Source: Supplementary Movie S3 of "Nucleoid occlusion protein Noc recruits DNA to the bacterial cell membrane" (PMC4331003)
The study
The authors ask how Noc, a DNA-binding protein that helps stop Bacillus subtilis from dividing across its nucleoid (the bacterial chromosome), works, and which parts of the protein it needs. They film fluorescently tagged normal and altered versions of Noc in living cells.

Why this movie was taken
It tests a shortened Noc lacking its first 10 amino acids (NocNΔ10), fused to monomeric YFP (strain DWA382). Companion movies show full-length Noc-mYFP, untreated or treated with the ionophore CCCP; no drug was added here. Cells were grown with 0.5% xylose, which switches on the fusion. The signal, shown in grey, is the YFP-tagged protein. Top panel: the corresponding 'zero-angle' image. Bottom panel: TIRF microscopy, which mainly detects fluorescence close to the cell surface facing the coverslip. TIRF images in the set were scaled identically. TIRF images were taken every 0.5 s for about 30 s; the printed clock runs from 0.0 to 28.5 s. Scale bar 5 µm.

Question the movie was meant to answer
Where in the cell is the shortened protein found, and how does its signal at the cell surface compare with the zero-angle view over time?

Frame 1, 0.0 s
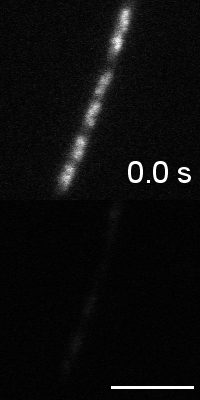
Noc is a ParB-family protein that helps *B. subtilis* avoid cutting its chromosome during division. From other work, it binds specific DNA sites scattered over much of the chromosome but sparse near the terminus (PMC4726725), and spreads from them into larger complexes. Its extreme N-terminus can form an amphipathic helix, a segment with one greasy face that can insert into the membrane, so full-length Noc could bring DNA to the cell periphery, where FtsZ assembles the division machinery. This strain's NocNΔ10-mYFP lacks those residues, so the movie asks whether the protein still gathers on the nucleoid and whether it still reaches the membrane.

At the start, the fusion is clearly expressed and concentrated in the cell interior: the zero-angle view shows a roughly 12 µm chain with three blocks of signal, each about two lobes, separated by dim gaps. The lobes are probably paired nucleoids, although DNA is not labelled, and imply that DNA binding survives the truncation. At the cell surface, TIRF detects only faint, diffuse patches along the chain, without sharp foci. In the companion movie of full-length Noc, at the same TIRF scaling, compact surface foci stand out and the mean surface signal is roughly nine times stronger. Little NocNΔ10 therefore seems to be held at the membrane; the residual glow may come from nucleoid-bound or free protein just within TIRF range.

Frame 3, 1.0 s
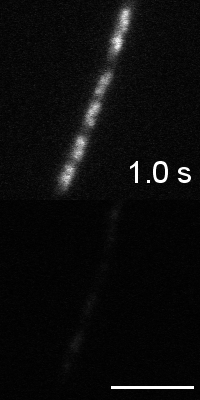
NocNΔ10 still does not build up at the membrane: over this second, TIRF shows the same faint, broad patches at the same places along the chain, and no sharp focus appears, moves or disappears. The slight unevenness within the patches is no larger than the flicker between successive images, so it cannot be read as molecules binding or leaving.

That the patches stay put suggests the weak surface signal follows something slow-moving, probably the edge of the Noc-coated nucleoid reaching into the TIRF layer. Freely diffusing protein would cross a cell well within half a second and average into an even haze, though it may add to the glow. Very brief membrane contacts could also be missed at this frame rate. The zero-angle view is one reference image repeated unchanged; it shows where the protein pool lies, but its constancy says nothing about nucleoid dynamics.

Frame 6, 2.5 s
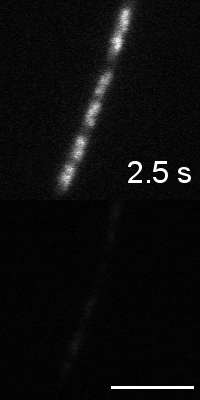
NocNΔ10 remains an interior, probably nucleoid-bound pool with no visible build-up at the membrane: through 2.5 s, TIRF still shows only the same weak, broad patches, and no focus forms, travels or vanishes. The patches look slightly fainter than at 1.0 s, but the difference is close to the flicker between images. If it continues, photobleaching is a likelier cause than protein leaving the surface.

The surface patches fall at roughly the same places along the chain as the interior lobes, which supports the idea that TIRF is catching the edges of Noc-coated nucleoids. Their brightness does not simply follow the lobes, however: the brightest lobe, near one end, does not give the strongest surface patch. Probably the nucleoids lie at slightly different distances from the coverslip, since TIRF excitation falls off steeply with depth. Weak, short-lived membrane contacts are not excluded.

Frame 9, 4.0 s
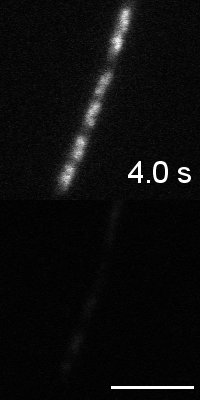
NocNΔ10 shows no visible change in its distribution between 2.5 and 4.0 s. TIRF detects the same faint, broad patches in the same places along the chain, with only image-to-image flicker and no focus forming or moving. The slight fading suggested at 2.5 s has not continued, so there is still no sign of bleaching or of protein leaving the surface.

The persistence adds a little to the case that the first 10 residues matter for membrane attachment. From other work, Noc's membrane binding is weak and needs CTP and its DNA sites, with CTP binding probably freeing the helix (PMC8429893), and many Noc molecules clustered on DNA are thought to make attachment firm. Here the protein is apparently still concentrated on the nucleoid, yet no surface clusters appear, so crowding on DNA probably cannot substitute for the missing segment. Full-length Noc supports this: in its companion movie it also lies in blocks along the chain, but forms bright, compact foci at the surface.

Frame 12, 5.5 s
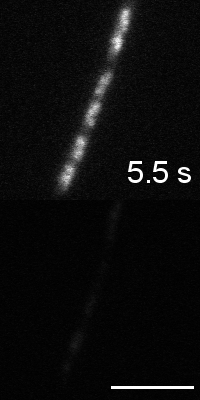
NocNΔ10 keeps the same distribution through 5.5 s, with no sign of recruitment to the membrane. In TIRF, the patch nearest one end of the chain looks slightly more concentrated in the latest images, but it stays broad and the change is within the flicker, so it is not evidence of a membrane-bound cluster forming.

The weak surface signal is lowest of all in the gap between the first two blocks, where it falls almost to background. Protein held all over the membrane, independently of DNA, should give a more continuous outline that includes that gap, so its absence fits protein retained on DNA and only partly reaching into the TIRF layer. The match to DNA is incomplete, however: one lobe of the middle block is clear in the interior view but gives no more surface signal than the shallower gaps do. Its nucleoid probably lies farther from the coverslip. The signal is so close to background that a sparse membrane-bound fraction could go unseen, and uneven contact between the cells and the coverslip could contribute to the patchiness.

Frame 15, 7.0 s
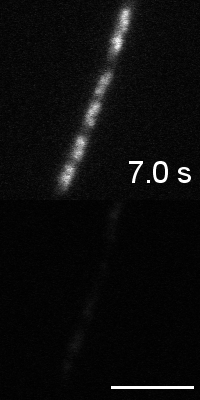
NocNΔ10 shows no lasting change between 5.5 and 7.0 s: it remains an interior pool with only weak, broad signal at the cell surface. The slightly concentrated patch near one end of the chain at 5.5 s looks more diffuse by 7.0 s, which supports reading it as flicker rather than the start of a membrane-bound cluster. A slight brightening now appears near the opposite end, in a single image, but it is just as faint and blurred.

With so little signal, photon noise could account for most of such fluctuations. Small movements of Noc-coated DNA into and out of the TIRF layer might contribute, but these images cannot separate the two. A stable membrane-anchored complex should be compact and stand well above its surroundings in successive images, as the foci of full-length Noc do in the companion movie, and none does here.

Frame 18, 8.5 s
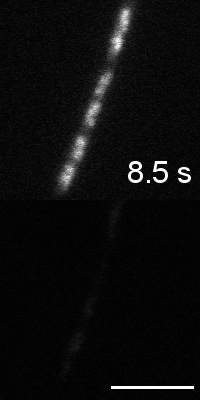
NocNΔ10 again shows no lasting change: through 8.5 s it stays in the cell interior, with only weak, diffuse signal at the surface. The slight brightening seen near one end at 7.0 s smooths out within the next image or two, so it too was probably flicker and not a membrane-bound cluster.

One surface patch, near the other end of the chain, remains a little brighter than its neighbours in each successive image. Persistence alone does not show anchoring, because DNA itself moves slowly. This patch is faint and spreads over about a micrometre, closer to the size of an interior lobe than to a compact focus. It is probably Noc-coated DNA lying slightly nearer the coverslip, although a loose membrane association there cannot be ruled out.

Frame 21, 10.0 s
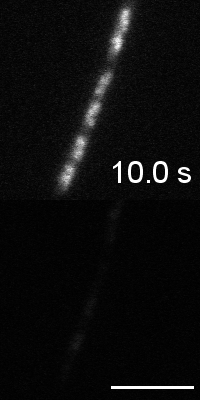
NocNΔ10 shows no lasting change through 10.0 s: it remains in the cell interior, with only weak, broad signal at the surface. The surface streak near one end of the chain looks slightly denser over part of its length at 10.0 s. This appears in only one image and stays blurred, so it is not evidence of a membrane-bound cluster forming.

The broad patch noted at 8.5 s, toward the other end, is still in place. Its persistence fits protein held on a slow scaffold: chromosomal DNA in bacteria typically shifts by only about a tenth of a micrometre over a second or so, too little to rearrange these patches visibly. The interior pattern also argues against the fusion having mostly been cut to free YFP, which would fill the gaps between lobes. The weak surface signal is therefore probably not due to lost or degraded protein, but to DNA-bound protein that lacks a membrane anchor.

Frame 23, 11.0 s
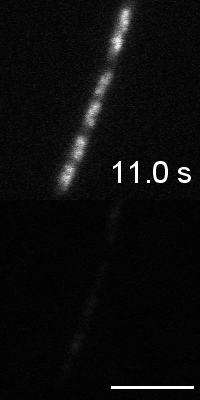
NocNΔ10 shows no lasting change through 11.0 s: it remains an interior pool with only weak, broad signal at the cell surface. The denser part of the streak near one end at 10.0 s evens out within the next image or two, so it was probably flicker too, while the broad patch toward the other end stays in place.

The evened-out streak is a little over 2 µm long, roughly the length of a two-lobed interior block, and fades near where that block gives way to a gap. That again fits TIRF catching the near side of Noc-coated DNA, with no separate complex on the membrane. If so, the truncated protein could still mark where the chromosome lies but would probably not hold that DNA against the membrane. Whether this costs the cell its protection against cutting the nucleoid needs a division assay, which this movie does not provide.

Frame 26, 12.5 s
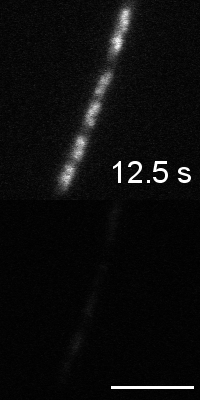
NocNΔ10 shows no lasting change through 12.5 s: it remains an interior pool, and TIRF detects the same weak, broad patches along the chain. In the latest image a small spot shows near one end of the middle block, beside the gap. It barely exceeds the flicker in any one image, but averaging the images so far puts it at the same place, about one and a half times as bright as the lobe next to it. It is therefore a steady, very weak feature, far dimmer than the surface foci of full-length Noc, and probably Noc-coated DNA at the nucleoid's edge; brief membrane contact is also possible.

The stable patches do not mean that the individual molecules are still. ParB-family proteins in other systems load onto DNA, slide and release over seconds to minutes, so NocNΔ10 could be exchanging continually while the DNA keeps the overall pattern in place. Steady fluorescence cannot distinguish such turnover from fixed binding; photobleaching recovery or single-molecule tracking could.

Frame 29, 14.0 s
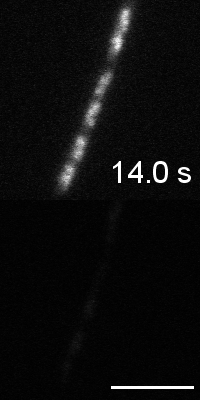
NocNΔ10 shows no lasting change through 14.0 s: it remains an interior pool with the same weak, broad surface patches. The faint spot at the end of the middle block can still be made out at 13.0 s, is lost in the flicker at 13.5 s and is faintly there again at 14.0 s. Over these images the surface signal of the whole chain is about 6% below its average. Such a small dip is more likely a change in focus or illumination than protein leaving the surface.

Cell geometry can explain a weak glow without any membrane binding. A *B. subtilis* cell is a little under 1 µm wide, with a wall a few tens of nanometres thick, and TIRF typically excites only the first 100-200 nm or so. The near edge of the nucleoid could therefore fall in the dim, deeper part of that layer, while most of the DNA-bound protein lies beyond it. This is probably the source of the patches, but their brightness alone cannot give the protein's distance from the membrane.

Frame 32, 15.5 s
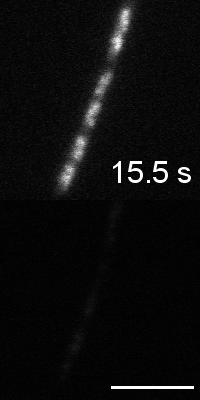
NocNΔ10 shows little change through 15.5 s: it remains an interior pool, and TIRF detects the same weak, broad patches along the chain. The streak near one end varies slightly from image to image, but no part of it sharpens into a membrane-bound cluster. About halfway through the movie, the surface signal of the chain as a whole is within a few per cent of its starting level, so general bleaching is not evident. The brightest patch, toward the other end, is now about 10% dimmer than in the first 10 s. TIRF excitation falls off so steeply that a shift of DNA by only 10-20 nm away from the coverslip could do this.

Losing Noc's own anchor need not leave the chromosome free of the membrane. In bacteria generally, DNA can be tethered indirectly when membrane proteins are inserted while still being made from nearby transcripts, although how much this matters in *B. subtilis* is uncertain. Such links could bring some NocNΔ10-coated DNA into the TIRF layer without the protein touching the membrane. That is a guess; the movie shows only that no strong surface signal develops.

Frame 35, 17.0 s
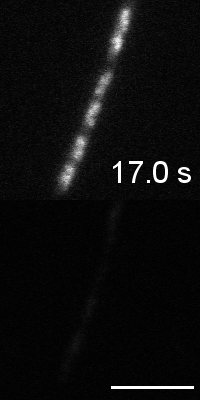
NocNΔ10 shows no lasting change through 17.0 s: it remains an interior pool with the same weak, broad surface patches. At 16.5 s the streak near one end looks like two denser parts about 1.4 µm apart, close to the 1.3 µm spacing of the two interior lobes there. The division blurs again at 17.0 s, but averaging the images so far shows the same two parts, the outer one brighter. TIRF is therefore probably catching two lobes of Noc-coated DNA, visible only intermittently through the noise, and not two clusters forming on the membrane.

ParB-family proteins work as dimers, which raises another possible source of the glow. If these cells also make untagged, full-length Noc (the background does not say), some NocNΔ10 could pair with it and be carried to the membrane by its partner's helix. The weak, unfocused surface signal suggests that any such rescue is slight. In a later study of xylose-driven fusions in cells lacking native *noc*, NocNΔ10-YFP likewise failed to form foci near the cell periphery (PMC8429893).

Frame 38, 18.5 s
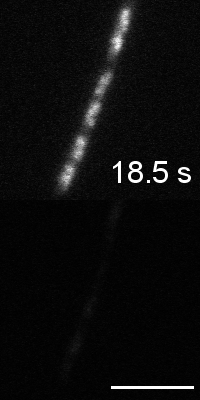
NocNΔ10 shows no lasting change through 18.5 s: it remains an interior pool, with the same weak, broad patches at the cell surface. At 18.0 s the streak near one end again looks split into two denser parts, matching the two-part pattern in the averaged images. Neither part sharpens into a membrane-bound cluster, so this still fits the two lobes of Noc-coated DNA beneath the surface.

Some proteins held by an amphipathic helix, such as MinD, delocalise when the membrane potential collapses (PMC11481878). No drug was added here, and loss of potential would not explain the weak signal in any case: in the companion movie, full-length Noc keeps bright, compact surface foci after 5 minutes in the ionophore CCCP, at least as strong as in the untreated chain. Noc's surface localisation in that movie therefore survives CCCP, and the weak signal of NocNΔ10 is better attributed to the missing helix residues than to a depolarised membrane.

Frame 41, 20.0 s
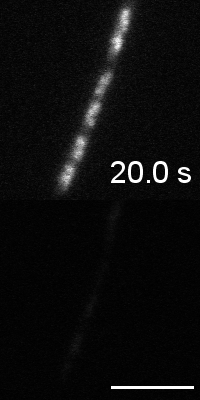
NocNΔ10 shows no lasting change through 20.0 s: it remains an interior pool, with the same weak, broad patches at the cell surface. The streak near one end is a little denser toward its outer part in these images, with a weaker inner part separated from it at 19.0 and 19.5 s. This is again the two-part pattern of the averaged images, and neither part sharpens into a membrane-bound cluster.

The weak surface signal could have a second cause besides a lost anchor. If the truncation also reduced Noc's spreading along DNA, fewer molecules would gather in each complex, and membrane contact would weaken for that reason too. Other work makes this less likely: purified NocNΔ10 still binds CTP when its DNA site is present and closes into a DNA clamp about as well as full-length Noc, yet fails to sediment with liposomes (PMC8429893). The movie itself shows only that the protein keeps a nucleoid-like pattern; it cannot measure spreading.

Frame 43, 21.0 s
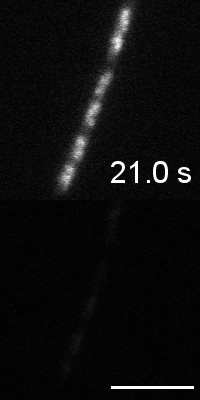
NocNΔ10 shows no lasting change through 21.0 s: it remains an interior pool with weak, broad patches at the cell surface. The outer part of the streak near one end looks slightly denser at 20.5 s, then blends back by 21.0 s, so it gives no sign of a membrane-bound cluster settling.

The gaps between interior blocks offer another check. Some probably contain division septa, although no membrane marker shows them. A septum brings two membranes together across the cell, so a protein with general membrane affinity could appear there as a bright crossband. The zero-angle view shows only dim gaps, which fits NocNΔ10 staying with the DNA. This is weak evidence about the anchor itself, because full-length Noc held on DNA might also be scarce at septa.

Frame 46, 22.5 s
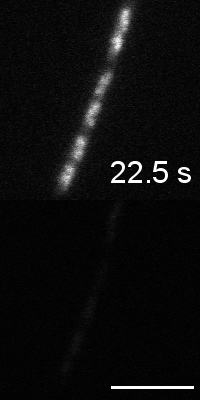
NocNΔ10 shows no lasting change through 22.5 s: it remains an interior pool with the same weak, broad patches at the cell surface. The streak near one end is fairly even along its length in these images, and the patches toward the other end blend a little more at 22.5 s. These differences are within the flicker, and no membrane-bound cluster appears.

The chain gives a limited check on whether membrane binding is simply switched off at one stage of the cell cycle. Half a minute is short compared with a *B. subtilis* cell cycle of tens of minutes, so this movie could miss a stage-dependent change in any one cell. Yet none of the probable nucleoids along the chain has a strong surface signal. That fits a defect shared by all of them, although sister cells in a chain are often at similar stages, so the sample is small.

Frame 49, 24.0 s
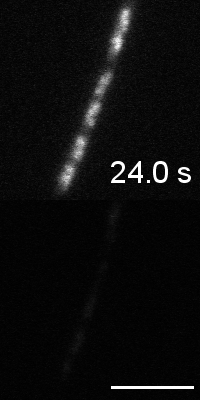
NocNΔ10 remains mainly an interior pool through 24.0 s, but the faint surface spot at one end of the middle block, beside a gap, becomes clearer. This is the site already seen weakly at 12.5 s. From 23.0 to 24.0 s it brightens over three successive images, to about one and a half times its earlier level, while the neighbouring part of the block does not. The denser part of the streak at 24.0 s is within the flicker.

The spot could be Noc-rich DNA that has moved slightly closer to the coverslip. In other work, Noc sites are sparse near the terminus (PMC4726725), and the origin regions of *B. subtilis* chromosomes often lie toward the nucleoid's outer borders, so Noc may be denser there. A brief, weak membrane contact is also possible. The spot remains far dimmer than the surface foci of full-length Noc, so it is not a cluster of the normal kind.

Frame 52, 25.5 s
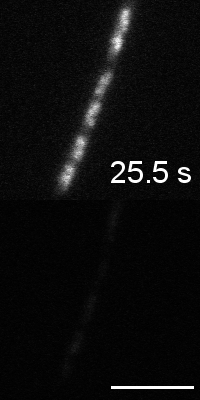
NocNΔ10 changes little through 25.5 s: it remains an interior pool with weak, broad patches at the cell surface. The small spot at one end of the middle block stays at its raised level in each image from 24.5 to 25.5 s, about 40% above its level before 23.0 s. A change lasting over a second or more is unlikely to be photon noise alone. It may reflect the nucleoid edge shifting toward the coverslip, or a weak membrane contact; the spot does not grow into a strong cluster.

The expression level is relevant here. Xylose drives the fusion, and its interior signal is clear. Judged from the photon noise, that signal is probably similar to the interior signal of full-length Noc in the companion movie, although the exposures are not given. Weak membrane binding generally increases with protein concentration, yet no strong build-up appears, which fits a real loss of affinity for the membrane and not a shortage of protein. How the level compares with native Noc was not measured here.

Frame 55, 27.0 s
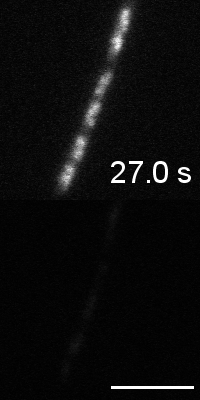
NocNΔ10 shows no lasting change through 27.0 s: it remains an interior pool with weak, broad patches at the cell surface, and the small spot at one end of the middle block stays at its raised level. The streak near one end again looks like two denser parts, clearest at 26.0 s and blurred at 26.5 and 27.0 s. The averaged images place these parts about 1.4 µm apart, matching the two interior lobes, so TIRF is probably catching two lobes of Noc-coated DNA. Neither becomes a sharp membrane-bound cluster.

If the lobes are separating sister chromosomes, the dimmer zone between them could be terminus-region DNA, where Noc sites are known to be sparse. That distribution is thought to let division start at midcell once most Noc-rich DNA has moved aside (PMC4726725). The truncated protein may therefore keep this positional information on the DNA while lacking the membrane contact needed to act on it. That is an inference, since neither DNA nor the division machinery is labelled here.

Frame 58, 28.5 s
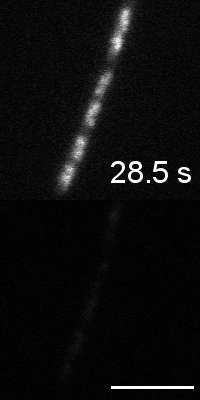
NocNΔ10 ends the movie much as it began, as an interior, probably nucleoid-bound pool with little protein at the cell surface. The outer part of the streak near one end looks a little more compact at 28.5 s, but it stays faint and blurred. The small spot at one end of the middle block remains about 40% brighter than before 23.0 s, dipping only at 28.0 s, while the brightest patch, toward the other end, has settled about 15% below its level in the first 10 s. The signal of the whole chain has not fallen, so these are slow local changes and not bleaching. They are probably small shifts of Noc-coated DNA nearer to or farther from the coverslip, though brief membrane contact at the spot remains possible.

Over the whole 28.5 s, TIRF shows no strong cluster forming, moving or leaving, whereas the matched movie of full-length Noc shows bright surface foci throughout. The simplest reading is that the first 10 residues are needed for stable membrane attachment but not for gathering on the nucleoid. Other work agrees: purified NocNΔ10 does not bind liposomes, and in cells it cannot replace full-length Noc in division control (PMC8429893).

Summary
Noc binds sites across much of the *B. subtilis* chromosome and, from other work, uses an amphipathic helix at its N-terminus to hold that DNA against the membrane, where it can hinder division. NocNΔ10 lacks that segment. At 0.0 s the zero-angle view shows the fusion concentrated in two-lobed blocks along a chain, separated by dim gaps. These blocks are probably nucleoids, so DNA binding appears to survive the truncation. This view is one repeated image, so it cannot report interior movement.

From 0.0 to 28.5 s, TIRF detects only weak, broad patches at roughly the same places as the interior blocks. No strong focus forms, moves or leaves, and the chain's total surface signal does not fade. Averaging shows steady detail beneath the flicker: a streak near one end has two parts about 1.4 µm apart, and a faint spot sits at one end of the middle block. The spot brightens by about 40% from about 23.5 s and mostly stays so, while the brightest patch is about 15% dimmer late in the movie than in the first 10 s. Most protein therefore seems to remain on DNA, with TIRF probably catching the nucleoids' near edges.

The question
NocNΔ10 is found mainly in the cell interior, in nucleoid-like blocks, and gives only a weak, diffuse signal at the cell surface throughout. The frames at 0.0, 7.0, 14.0, 21.0 and 28.5 s all show this contrast. In the identically scaled movie of full-length Noc, the surface signal is roughly nine times stronger on average and concentrated in compact foci. A surface focus about one-eighth as bright as the strongest of those would have been noticed here. Full-length Noc also keeps such foci in CCCP, so a depolarised membrane would not explain the loss.

The zero-angle view is not a time series, so the views can be compared over time only on the TIRF side. Exposures are not given, but photon noise suggests similar interior signals for the two proteins. That the first 10 residues are needed for membrane attachment is therefore well supported, and agrees with the failure of purified NocNΔ10 to bind liposomes (PMC8429893). The comparison here still rests on one chain of cells for each protein.

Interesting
First, surface brightness does not follow interior brightness: the brightest interior lobe lacks the strongest TIRF patch, and one lobe of the middle block gives no more surface signal than some gaps. Nucleoids may lie at different depths, or cells may touch the coverslip unevenly. I am confident of the mismatch, less of its cause. Imaging NocNΔ10 with DNA and membrane dyes at several TIRF angles would test it.

Second, the spot at one end of the middle block brightens late while the strongest patch dims. Shifts of DNA by some tens of nanometres in depth could do both; residual membrane contact, possibly through pairing with untagged Noc if present, is another possibility for the spot. I am fairly confident of the changes, unsure of the cause. Labelling the origin, and repeating the film in cells without native *noc*, would help.

Third, the interior blocks are two-lobed, and the surface streak has two parts at the same spacing. The dimmer middle may be terminus DNA, where Noc sites are sparse, so the truncated protein may keep its normal map of binding sites. I am fairly sure of the lobes and the match, unsure that the middle is terminus DNA. ChIP-seq of NocNΔ10, plus terminus labelling, would test this.

